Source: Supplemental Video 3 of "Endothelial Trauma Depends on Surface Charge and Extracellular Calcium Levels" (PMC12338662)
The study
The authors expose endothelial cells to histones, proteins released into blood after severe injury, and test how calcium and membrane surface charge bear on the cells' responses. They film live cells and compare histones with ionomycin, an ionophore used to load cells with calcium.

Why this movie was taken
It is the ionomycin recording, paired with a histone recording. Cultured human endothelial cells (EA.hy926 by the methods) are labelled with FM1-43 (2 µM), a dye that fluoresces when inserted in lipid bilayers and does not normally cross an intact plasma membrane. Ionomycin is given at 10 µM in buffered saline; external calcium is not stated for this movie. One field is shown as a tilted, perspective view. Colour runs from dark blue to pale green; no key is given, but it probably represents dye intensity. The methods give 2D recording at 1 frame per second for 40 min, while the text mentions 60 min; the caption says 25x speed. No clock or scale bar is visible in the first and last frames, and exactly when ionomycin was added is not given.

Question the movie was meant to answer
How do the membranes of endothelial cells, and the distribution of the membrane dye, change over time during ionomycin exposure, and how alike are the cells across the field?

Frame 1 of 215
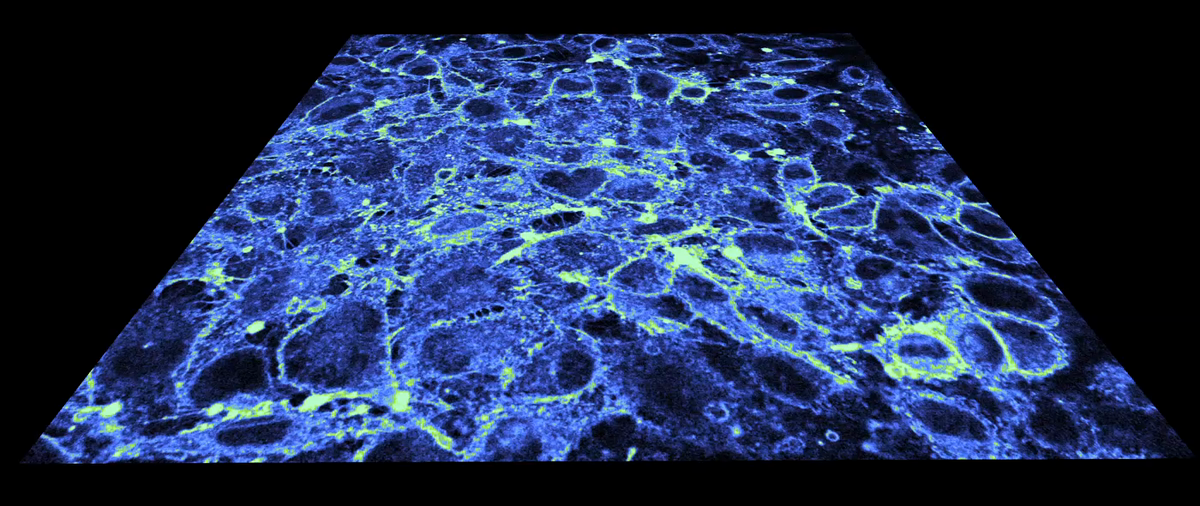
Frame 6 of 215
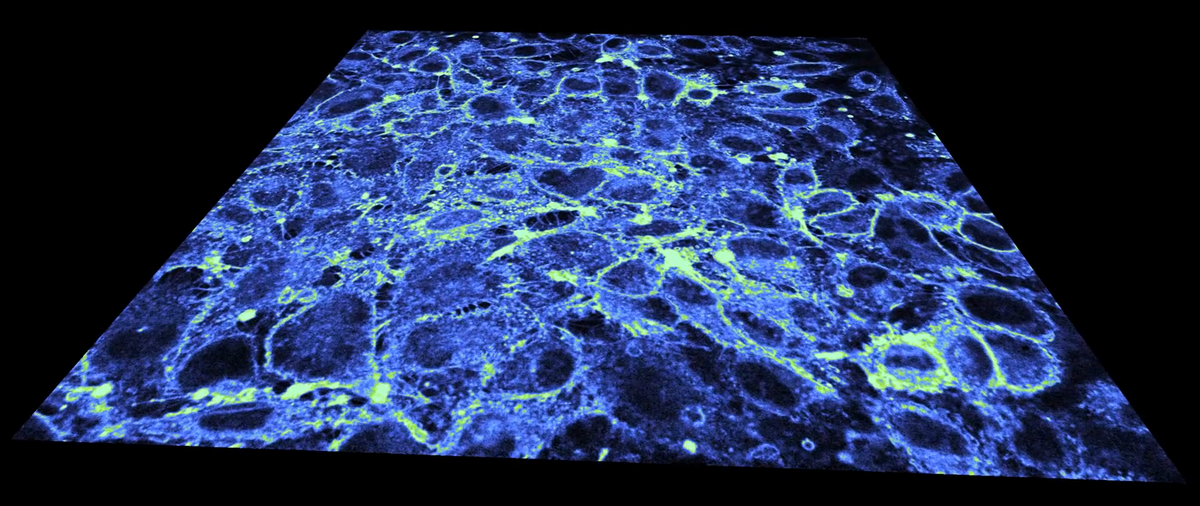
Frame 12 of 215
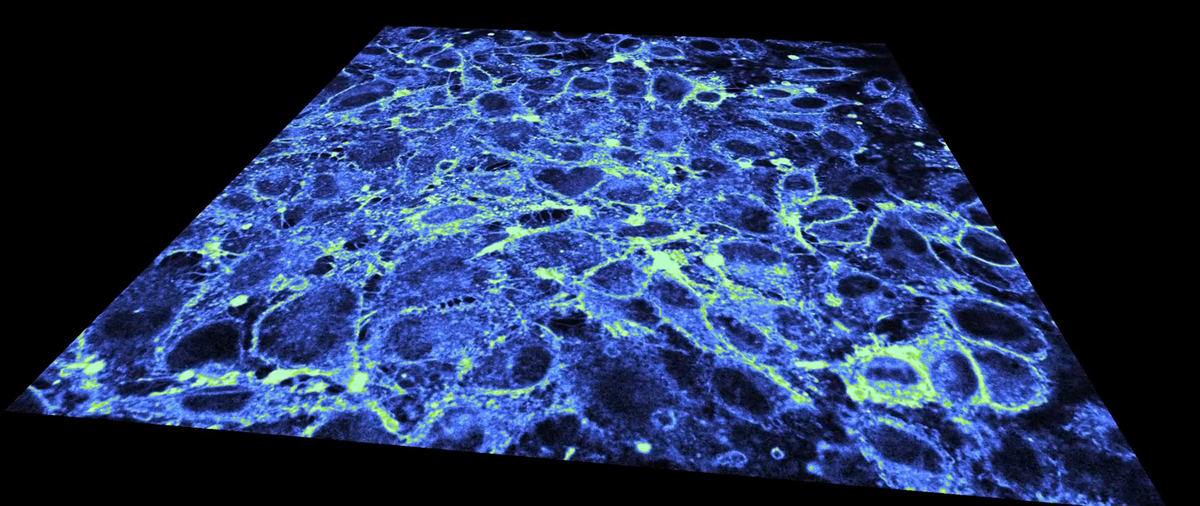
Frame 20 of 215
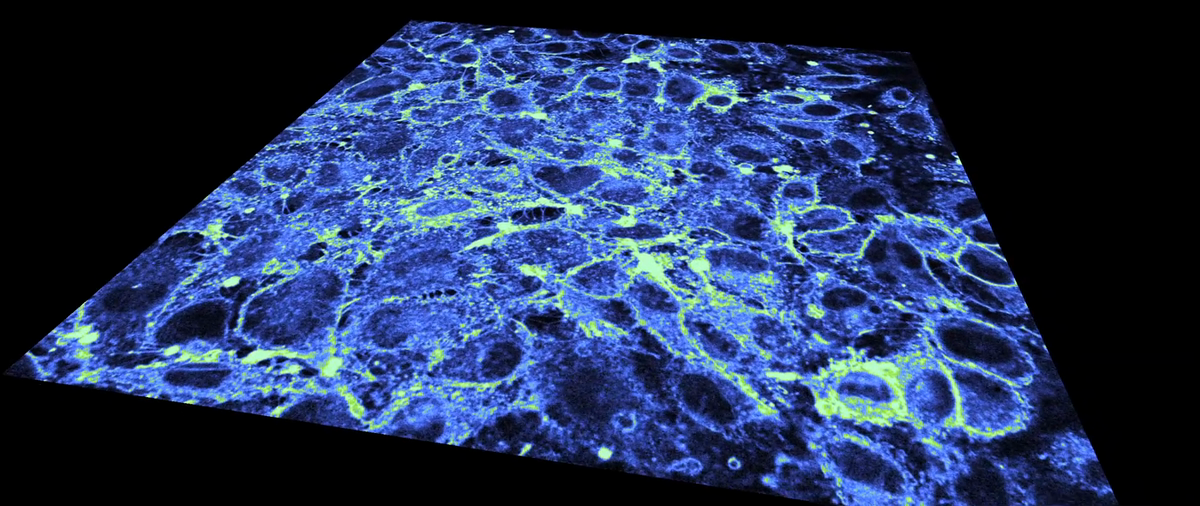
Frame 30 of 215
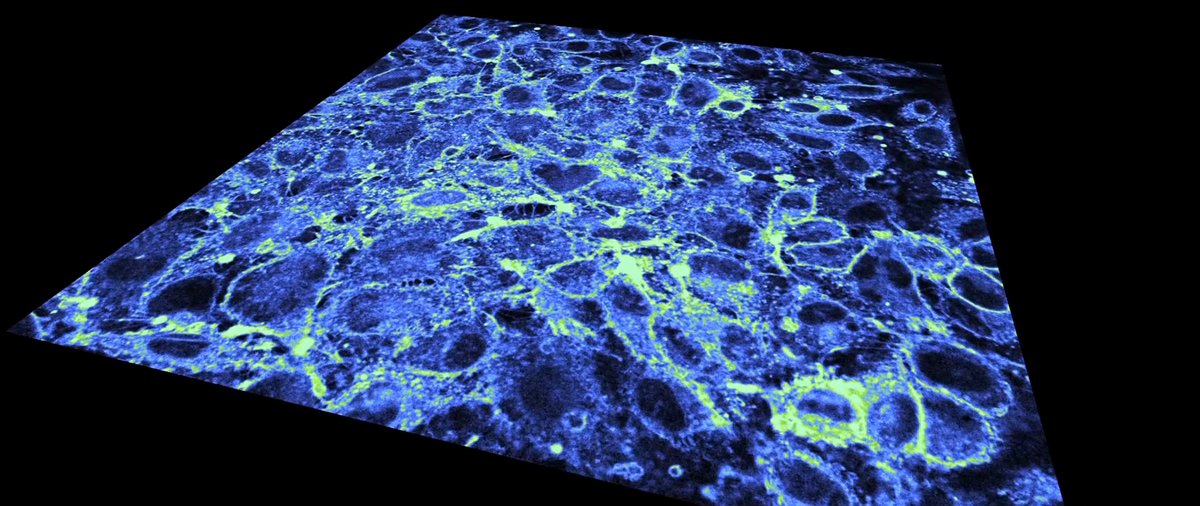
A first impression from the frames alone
Two initially unremarkable cells become the strongest loaders, with sharp limits at their borders. Seen in frames: neither cell stands out in frame 1. The mid-sheet cell is already strongly labelled by about frame 72, and the front-edge cell becomes a dense bright patch from about frame 104 onward, while adjoining cells stay much weaker. Inference: dye supply is shared, so uptake capacity or surface permeability is set cell by cell and starting label does not predict it. The mid-sheet cell also gains label over its nucleus, so it may be leaky, whereas the front-edge cell may be endocytosing heavily.

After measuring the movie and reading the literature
Two dye-bright cells, only one a late riser
In one sheet of blood-vessel cells given a calcium-loading drug, the two cells that end brightest with membrane dye (of 81 measured) are not two dim surprises: one is already second brightest when the movie opens, and the other starts 21st and gains more than its 20 matched peers.

Two tests that the reader's idea needs could not be run: gain against true resting label, and a separation of leaky from endocytic cells. The cause of uneven loading is therefore untested here.

When ionomycin loads endothelial cells with calcium, the membrane dye FM1-43 spreads from cell outlines into the cytoplasm. The reader picked two cells that end very bright and proposed that uptake is set cell by cell, whatever the starting label.

I flattened the sheet and measured 81 hand-marked cells. The final state is as described: the two cells rank first and second, their nearest neighbours are dimmer, and two of three profiled borders are fairly sharp. The opening state is right for one cell of two. The mid-sheet cell is already second of 81, with a bright halo. The front-edge cell begins 21st, climbs smoothly, and ends above all 20 cells of matched start.

In this field, opening brightness predicts final brightness (rank correlation about 0.85). Whether gain depends on opening brightness is undetermined, as its sign changes with the assumed display curve. A second ionomycin field gives 0.9; a histone field, where dim cells visibly brighten, gives 0.57, so the measure can register such a case, roughly.

Several results go against a plain 'ordinary variation' account. The front cell is an outlier (2.6-3.4 SD). With a tight ring the mid cell also gains more than expected (1.9-2.5 SD), and it beats both of its only two matched cells. Both show more dye at the nuclear centre than their rings predict. And Fig 2B's ionomycin row, which by eye is this field turned by 180 degrees, shows both sites dim at 0 and 20 minutes. So both cells may have been unremarkable at rest. I infer that the movie opens after loading began, which makes its first frame a poor baseline for the reader's claim and for mine.

The split into a leaky mid cell and an endocytosing front cell is unsupported: nuclear-centre signal reaches 205 in both, the front centre is poorly placed, and out-of-focus membrane could look the same.

I favour graded variation exaggerated by a saturating display (about 70%). It is already plotted: Fig 3B-C shows ionomycin cells spread from near 0 to about 18, chiefly in one replicate of three, though the text says synchronized and uniform. Ionomycin effects on FM dye that depend on the cell are known with and without TMEM16F. What is left is one front-edge outlier, chosen afterwards and cut by the margin. Raw data from time zero with an impermeant nuclear dye would settle it. Figures 1 and 5-7 and the supplementary PDFs were not opened.

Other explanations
Probabilities overlap, since several can act together.
(a) Uptake or permeability set cell by cell, independent of starting label (the reader): about 15%. For: 2 of 3 profiled borders fairly sharp; the front cell beats 20 of 20 matched cells; both sites look dim at 0 and 20 min in Fig 2B. Against: opening label predicts final label in 81 cells. Untested: independence from resting label, and any cause.
(b) Mid cell leaky, front cell endocytosing: about 5%. For: the mid nucleus ends 2.1 SD brighter than its ring predicts. Against: so does the front centre (2.3 SD), to the same 205, though that centre is unsafe; the mid nucleus is already third brightest of 81 at opening; out-of-focus membrane over the nucleus could look the same. The paper's separate SYTOX assay finds 94.8% of ionomycin cells double-positive, which gives no split of this kind.
(c) Thickness, overlap or slow focal change as main cause of these two: about 20%. For: one optical plane, crowded cells, front cell cut by the margin, shifting nuclear edge in the front patch. Against: stable position and smooth rise exclude a jump only.
(d) Display saturation and the blue-to-green change exaggerate contrast: contributes (mid cell 3% to 46% saturated, front 0 to 34%), but does not by itself create the rank order.

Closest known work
Nearest: PMC12338662 (source, opened): same recording; per-cell ionomycin dye traces with wide spread already in Fig 3B-C. Left as new: only the comparison of opening, final and matched-cell brightness in 81 cells of one field, including one front-edge outlier.
PMC6345885 (opened by keyword): in Jurkat T cells ionomycin expands membrane and raises FM4-64 binding; cells lacking TMEM16F undergo massive endocytosis instead. Same: ionophore, FM dye, outcome depends on the cell. Differs: genetic contrast, T cells, seconds, no monolayer mosaic.
PMC3839538 (opened by keyword) and PMC3839537 (commentary, opened by keyword): calcium-triggered massive endocytosis in BHK fibroblasts; a possible dye route, patch-clamped single cells.
PMC1779769 (not opened, abstract only): FM1-43 enters through mechanosensitive channels.

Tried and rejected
Other display transforms and a tighter ring: start-to-end holds (0.82-0.87), start-to-gain changes sign. Excluding the dim corner, 67 cells: start-to-end 0.82, start-to-gain -0.37.
Tile test: main movie start-to-end 0.88, start-to-gain +0.08 to +0.15; Video 5 field 0.90-0.92, start-to-gain +0.56 to +0.63, i.e. there gain does rise with start, unlike the ring result here; histone field, where dim cells visibly brighten, 0.57-0.58 and near 0. Tile sizes are not matched to cells, displays differ, so this is a rough check.
Trace dip and spike near frames 49-60: rectification failure, discarded. Sudden focus or field jump: not seen. The match to Fig 2B was made by eye, not registered. Figure pixels could not be measured.

